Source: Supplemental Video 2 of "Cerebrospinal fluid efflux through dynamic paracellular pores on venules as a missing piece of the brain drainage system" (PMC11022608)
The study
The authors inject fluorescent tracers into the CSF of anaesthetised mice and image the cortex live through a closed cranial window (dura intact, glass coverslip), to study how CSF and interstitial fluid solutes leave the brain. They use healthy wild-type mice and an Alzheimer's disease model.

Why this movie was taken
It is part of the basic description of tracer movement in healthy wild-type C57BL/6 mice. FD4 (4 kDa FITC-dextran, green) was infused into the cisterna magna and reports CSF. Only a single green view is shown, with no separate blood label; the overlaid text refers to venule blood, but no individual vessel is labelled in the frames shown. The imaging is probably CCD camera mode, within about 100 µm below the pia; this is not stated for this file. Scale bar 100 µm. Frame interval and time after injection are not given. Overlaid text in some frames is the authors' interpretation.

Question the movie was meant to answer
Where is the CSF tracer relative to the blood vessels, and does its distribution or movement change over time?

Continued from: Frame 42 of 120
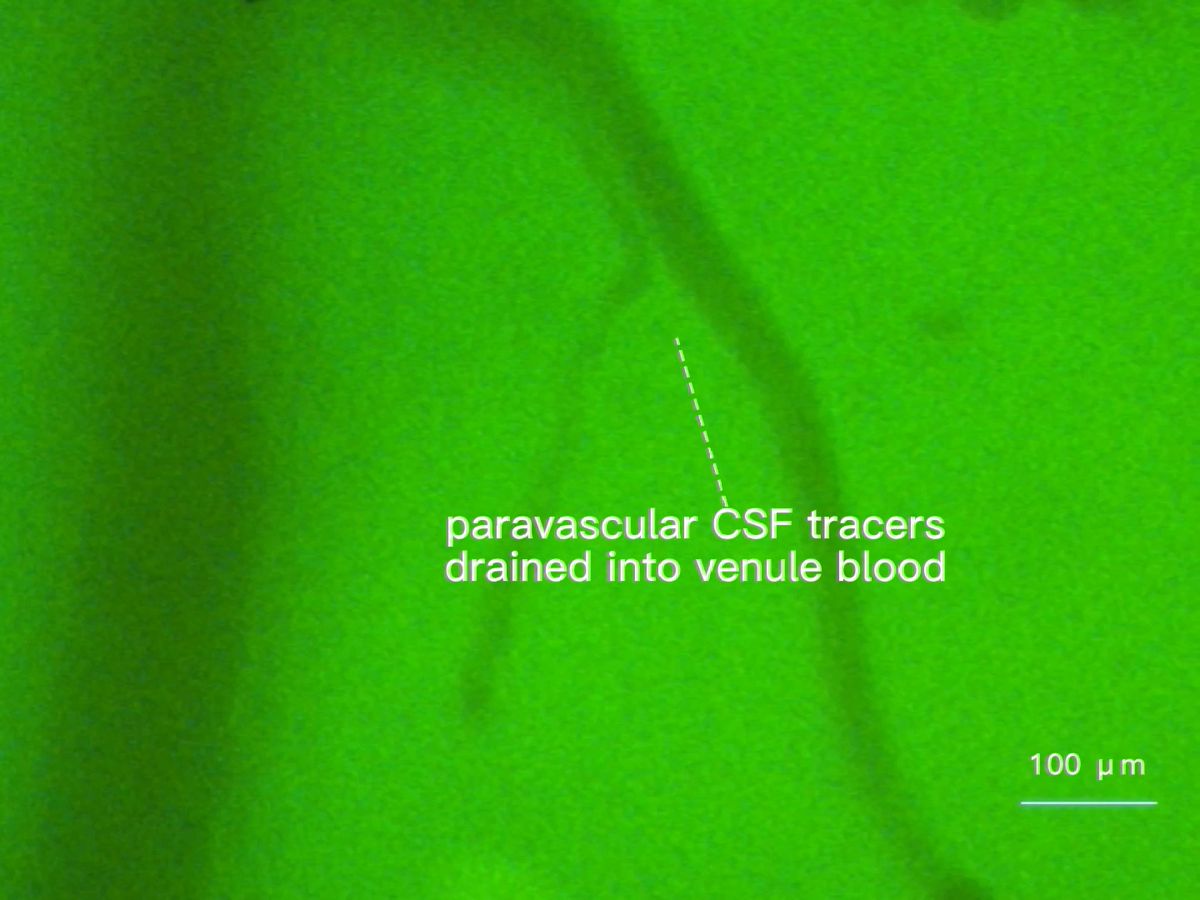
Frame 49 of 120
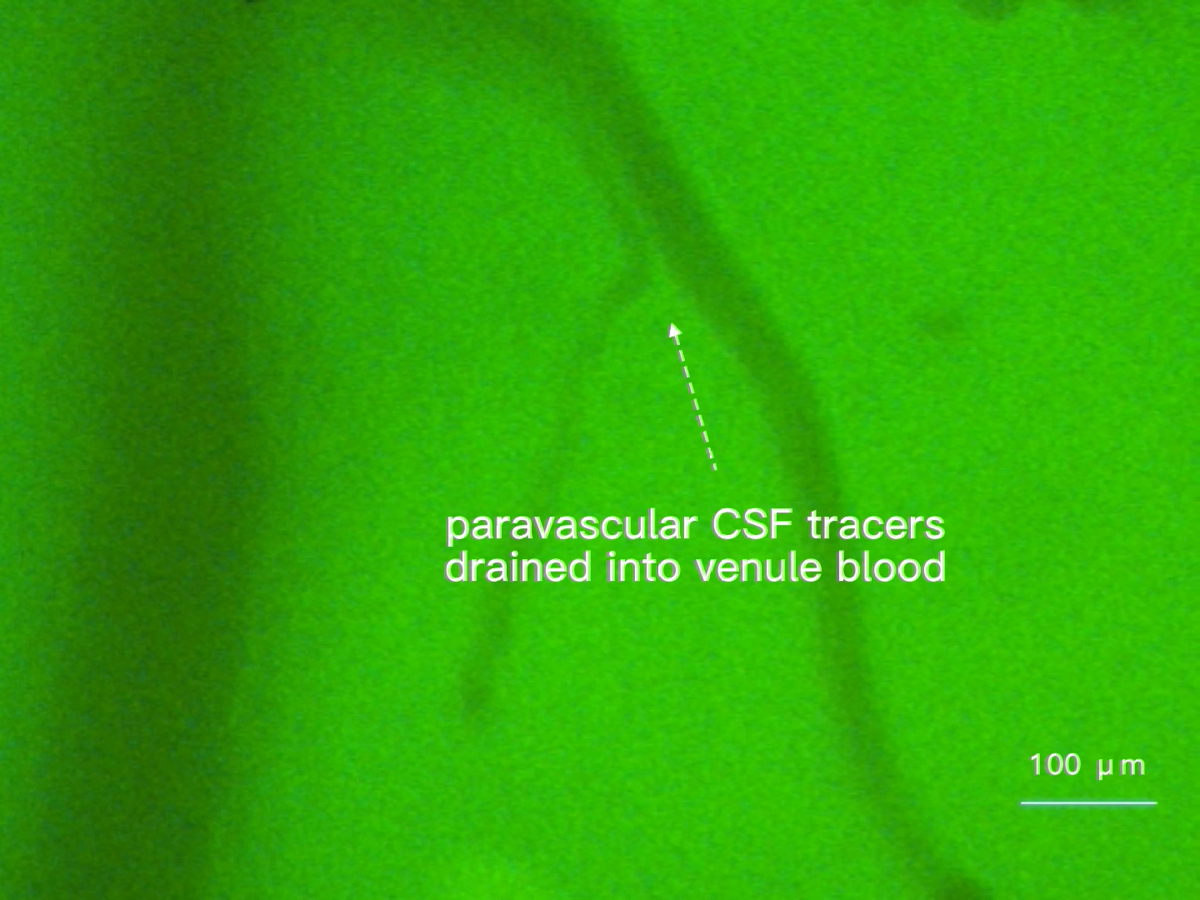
The fine branch and its outflow keep the partly faded state they had just reached, so this interval shows no further filling or emptying with red cells. The thin middle thread, the short dark segment at the fork and the pale band beside the tributary all persist, and FD4 stays evenly high between the vessels, with no loss or gradient toward the fork.

In a perfused, breathing mouse, red-cell patchiness and tissue position should both vary. Here both stop together while the authors' arrow is drawn and begins to withdraw, because the same image is held; the blood has not stalled.

The persistent pale path is therefore one blood state seen repeatedly. It could be FD4-bearing plasma, as the authors propose, or red-cell-poor plasma transmitting tissue fluorescence, and nothing here shows FD4 entering the venule.

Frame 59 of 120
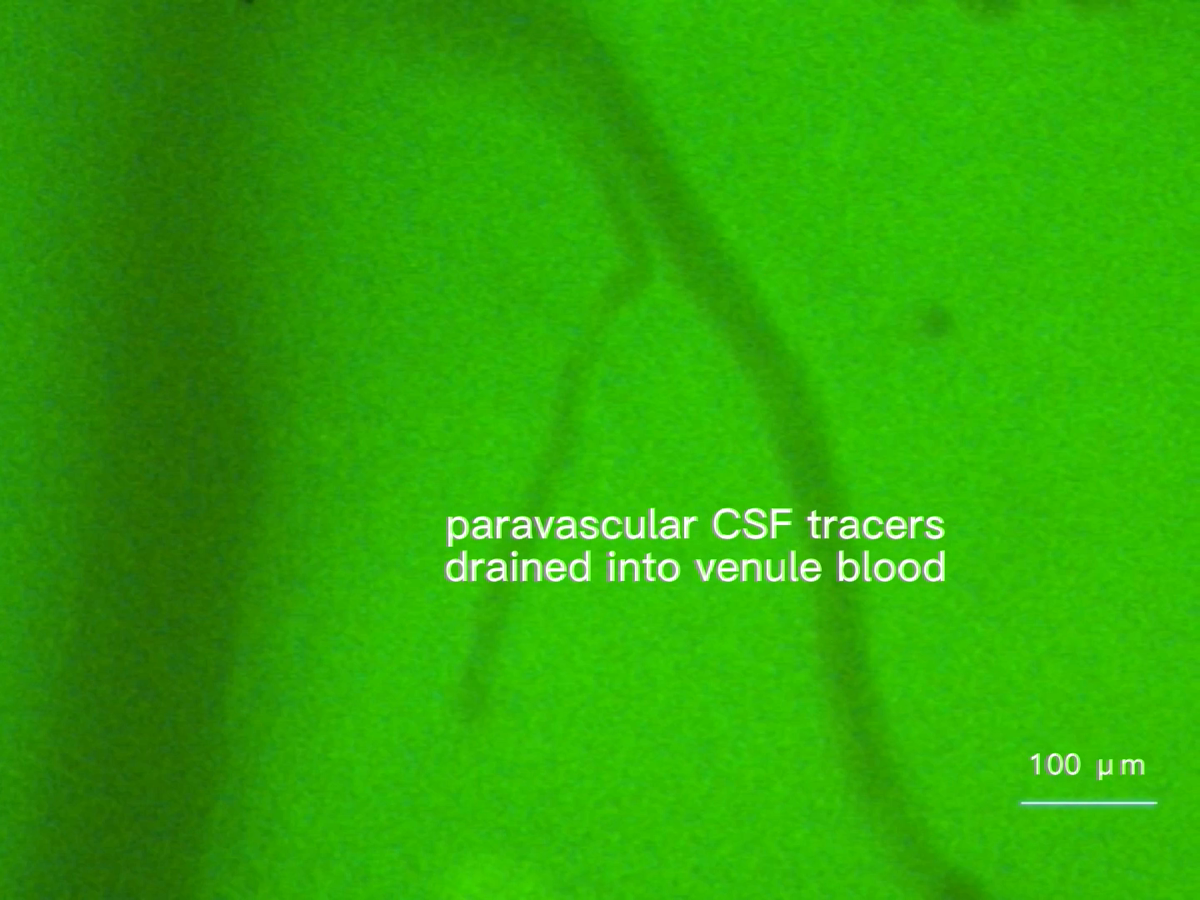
Red cells have probably refilled the fine branch after one intermediate, patchy state. In the first new image the branch's middle darkens again, while the segment at the fork fades a little and the band beside the tributary weakens until no separate strip can be made out. In the second, at the end, the branch is continuously dark to the fork, and the band has returned with the lighter strip between them. The band follows the nearest part of the branch rather than its middle, which fits patches of red-cell-rich and cell-poor blood on one connected path, though flow direction is unresolved.

The small isolated dark spot, possibly a vessel seen end-on as it dives or rises, becomes darker and about twice as large while the fork segment is still faint, and keeps this appearance. The tributary holds its contrast, so a whole-field focus shift explains the fading less well, though local tilt remains possible.

FD4 outside the vessels stays evenly high. The strip is dimmer than the surrounding tissue, so it may hold FD4-bearing plasma, as the authors propose, or simply lack haemoglobin absorption. No FD4 is seen crossing the wall.

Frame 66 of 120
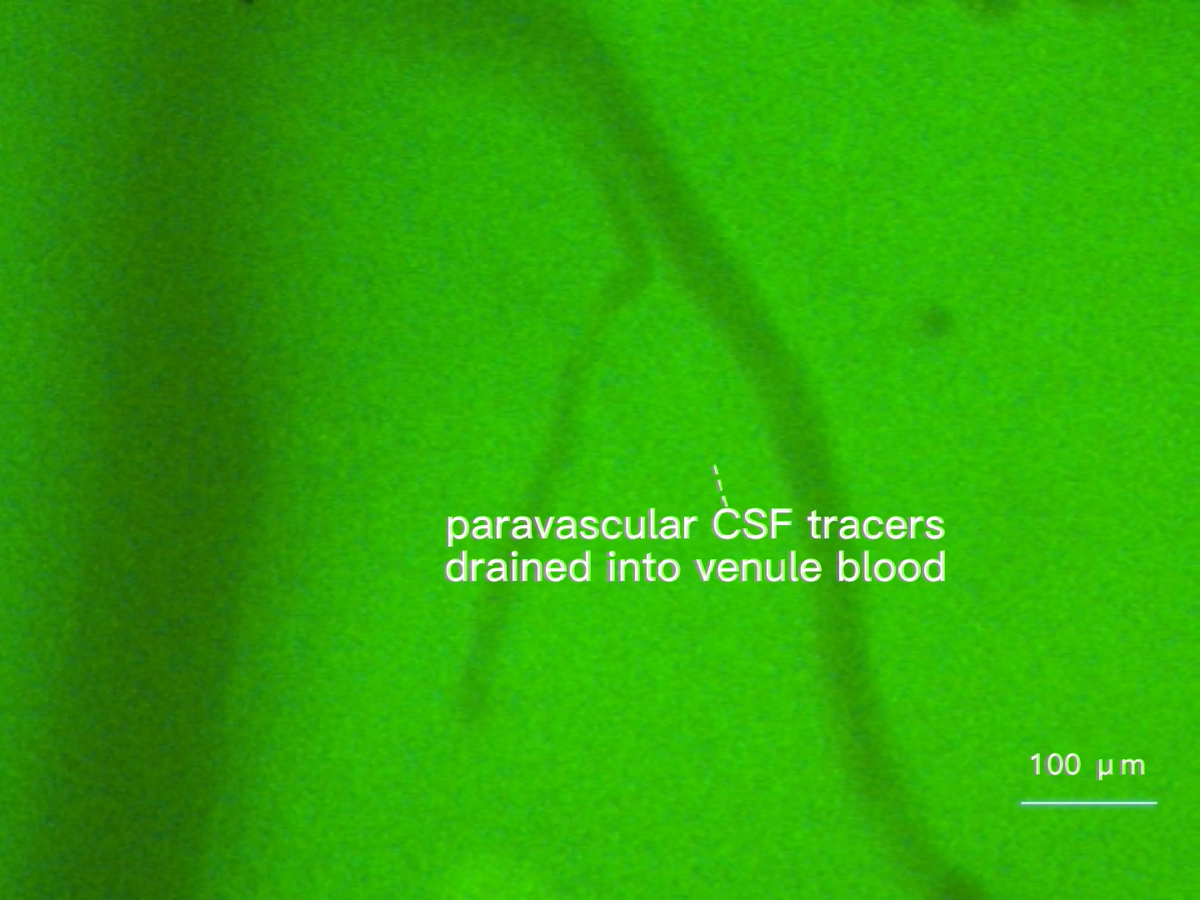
The fine branch stays filled with red-cell-rich blood, and the band beside the tributary and the lighter strip between them persist. FD4 also stays evenly high outside the vessels, with no front, loss near the fork or visible crossing of a wall. This is one image held while the authors' pointer starts to be drawn again, so the steadiness says nothing about flow.

The tributary beyond the fork and the broad trunk stay dark, as they have throughout. If FD4 does enter the venule, this could mean that it is quickly diluted in a larger blood volume, or that haemoglobin in these thicker columns hides it. It would look the same if no FD4 entered. Among the connected vessels, only the fine branch and its outflow, thin enough for a few red cells to change their contrast, have varied clearly so far, and that contrast cannot separate FD4 in plasma from a lack of red cells.

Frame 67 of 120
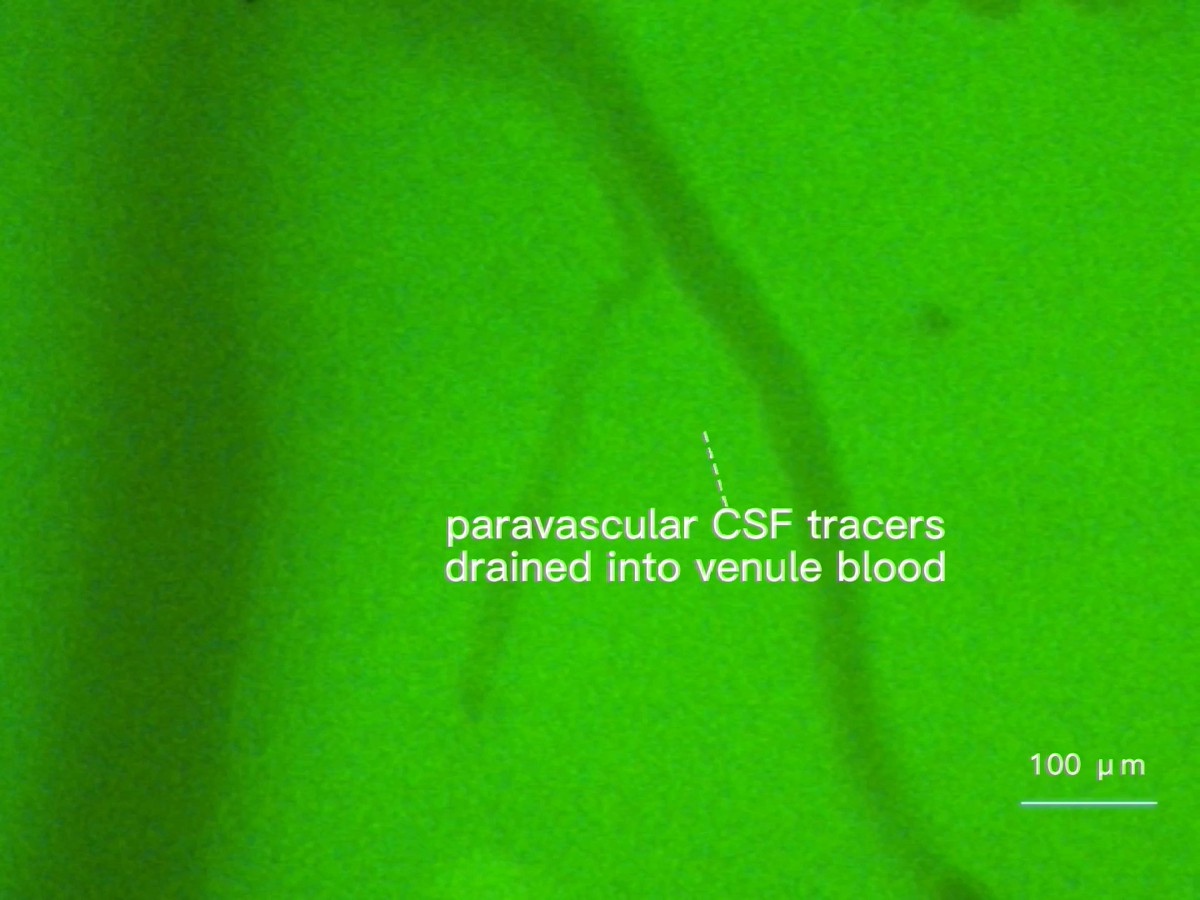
The fine branch and its outflow band have probably lost some red cells again, though tissue movement may explain part of the change. The branch pales through its upper half and middle, and a little at its far end, while the short segment at the fork stays dark. The band beside the tributary weakens too, leaving the lighter strip less distinct. This again fits uneven, thinner red-cell filling of one connected path.

The tributary and trunk also shift slightly, and the isolated dark spot changes shape, so pulsation or breathing could have altered focus. The tributary nevertheless stays dark, arguing against a uniform loss of contrast.

This is a new image rather than a continuation of the held one, so it is a second blood state at an unknown later time. FD4 outside the vessels remains evenly high. The paler branch could contain FD4-bearing plasma or simply absorb less surrounding fluorescence; no FD4 is seen crossing its wall.

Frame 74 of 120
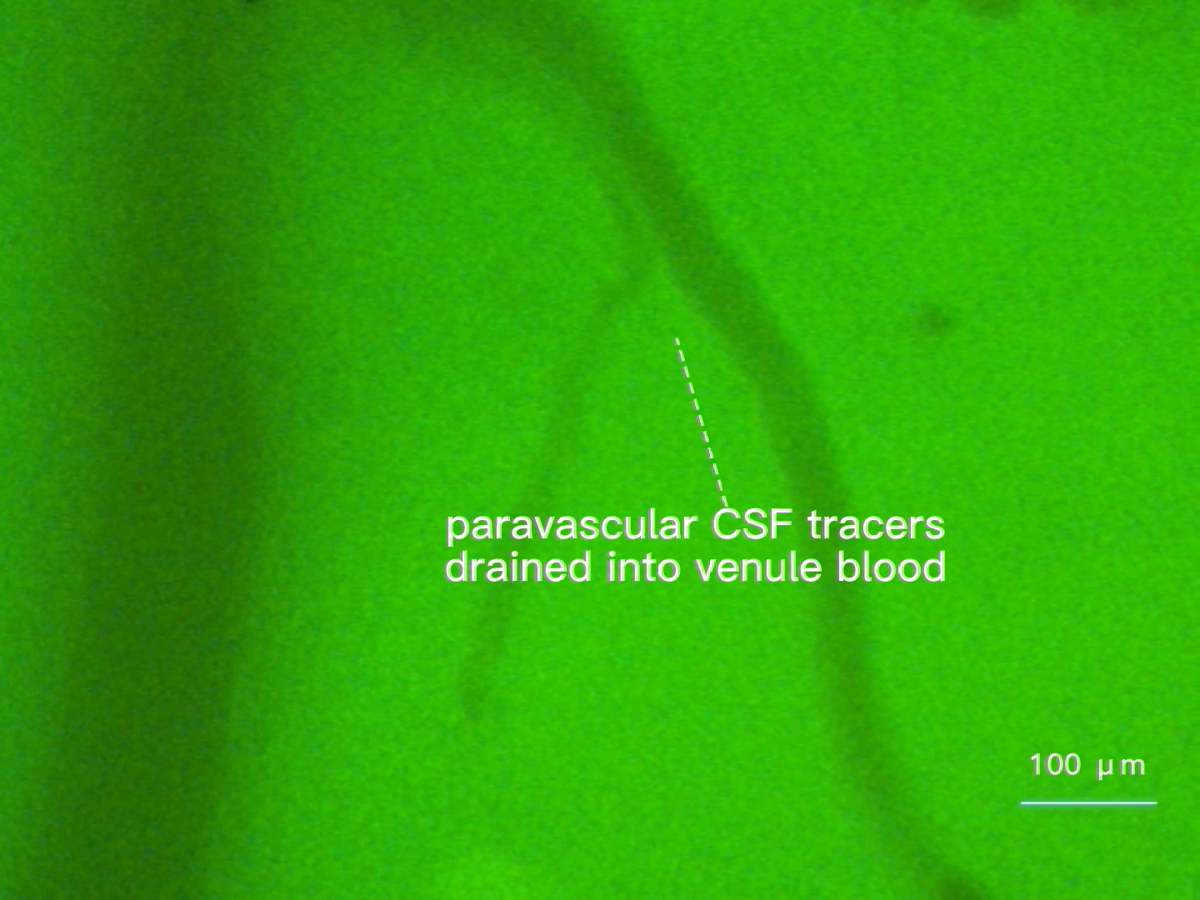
The fine branch stays partly depleted of red cells, pale through its upper half and middle and dark in a short segment at the fork, and the weakened outflow band beside the tributary persists. FD4 remains evenly high in the fork and around both vessels. The same image is held while the authors' pointer lengthens, so it cannot show how long this blood state lasts.

The even FD4 near the fork also does not rule out drainage. In other work, even a larger 10 kDa dextran diffuses through brain tissue at about 50 µm² per second [PMC5578736], enough to carry tracer tens of micrometres within a minute. A slow leak into a venule could therefore be refilled from surrounding fluid without leaving a visible dip, and out-of-focus tracer could hide a shallow one. The same pattern is expected if FD4 simply stays outside the vessels, and none is seen crossing a wall.

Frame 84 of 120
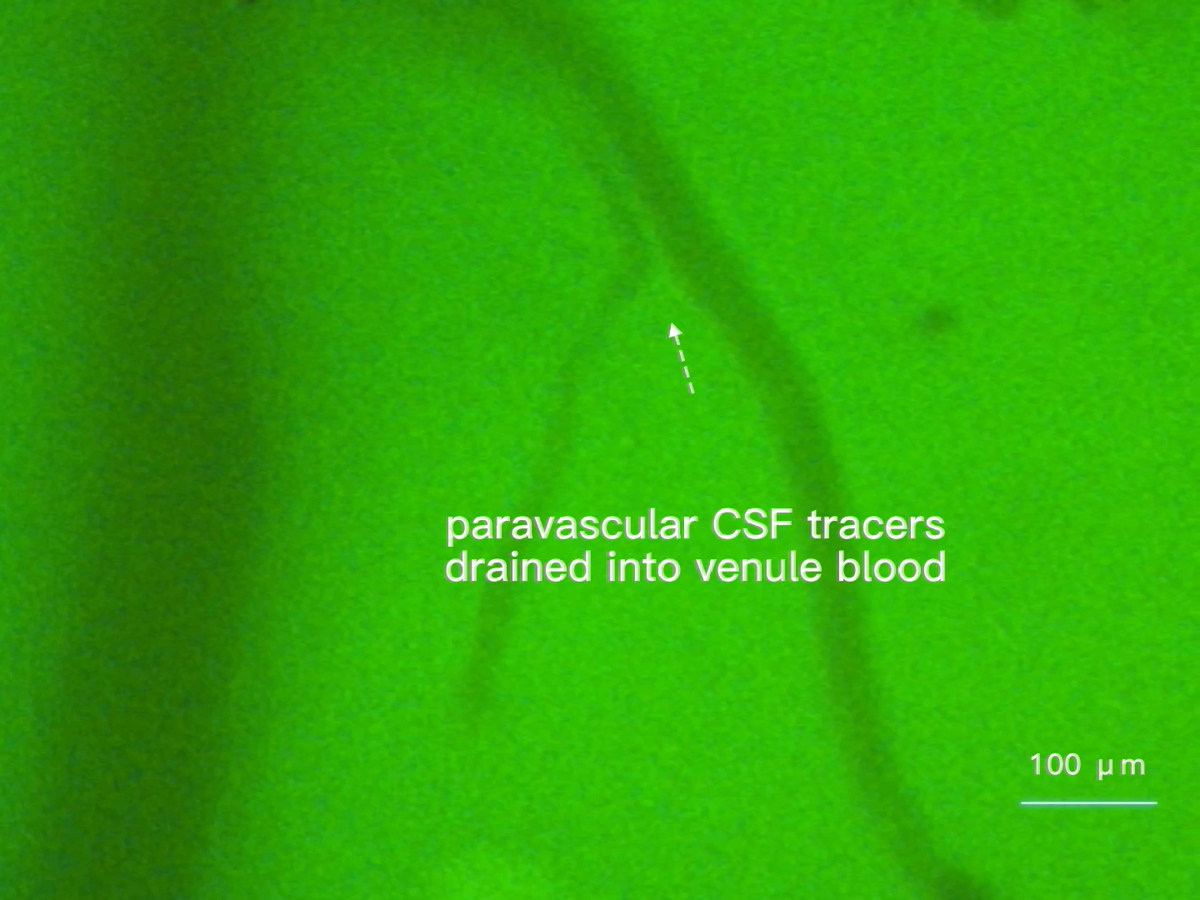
The red-cell content of the fine branch is probably still fluctuating without settling into a filled or empty state. In the first of two new images its middle darkens, so the branch is traceable almost to the fork, and the band beside the tributary strengthens slightly. In the second its middle is pale again, its far end somewhat less dark, and the band weaker. Band and branch thus still tend to vary together, though only loosely. The lighter strip is clearest in this second image. Small changes in the tissue and the isolated spot leave room for motion or focus.

No dark or pale segment can be followed along the branch, so flow direction stays unknown. In other work, blood in mouse cortical venules averages about 2.4 mm per second and near postcapillary venules about 0.8 mm per second [PMC10362155], so it could cross this roughly 350 µm branch in under half a second, possibly between images.

FD4 outside the vessels stays evenly high, the tributary stays dark, and no FD4 is seen entering it. The clearer strip could be FD4-bearing plasma, cell-poor plasma transmitting tissue fluorescence, or an extravascular gap.

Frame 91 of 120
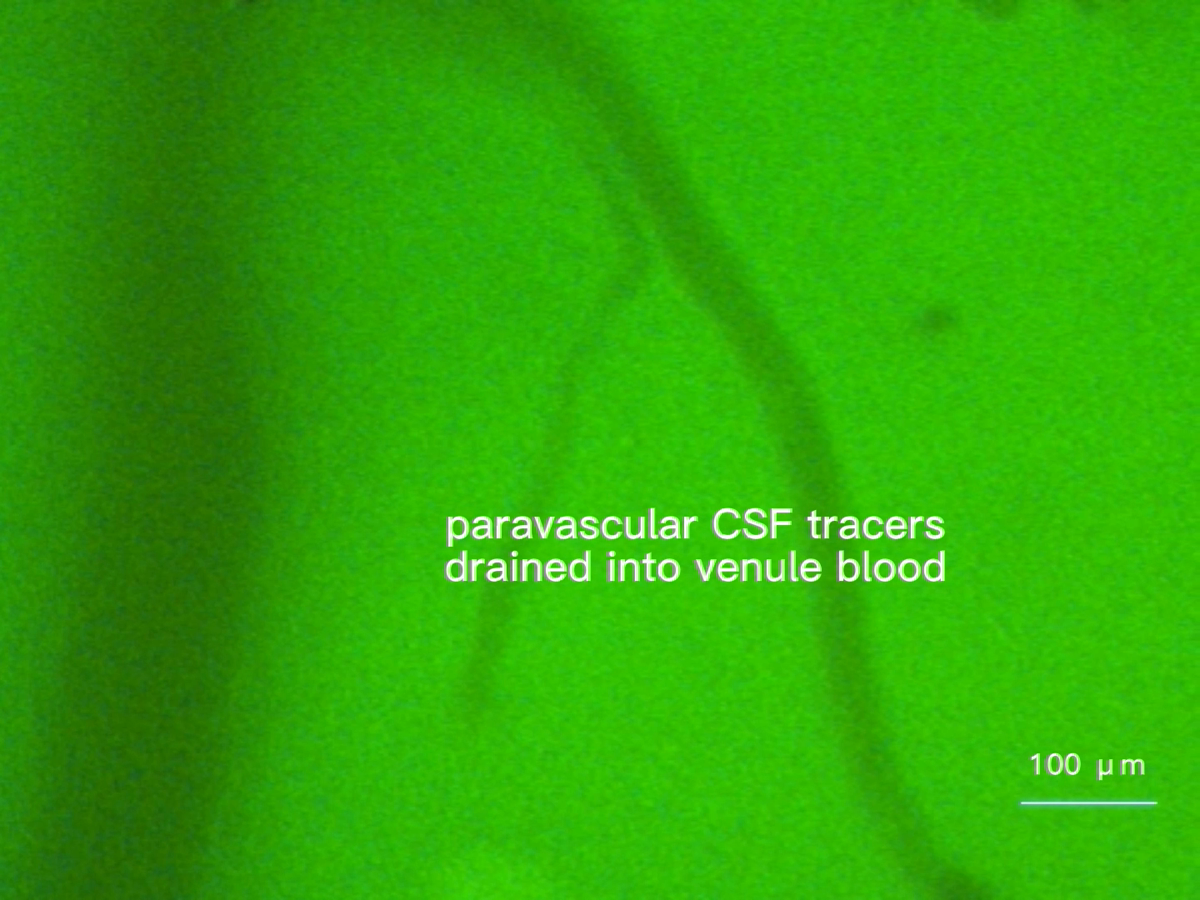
The fine branch stays only partly filled with red cells, and this interval shows no further filling or emptying. The branch remains a thin thread traceable from the fork to its darker far end, the band still runs beside the tributary, and the lighter strip still lies between them. One image is held while the authors' pointer withdraws, so the steadiness cannot show a stable stream or stalled blood.

The strip opens at the fork into brighter FD4-filled tissue and becomes less distinct away from it. An extravascular wedge closing between converging vessels would look like this, but so would a plasma layer thinning as red cells spread across merged streams. FD4 outside the vessels shows no loss, and none is seen entering the tributary.

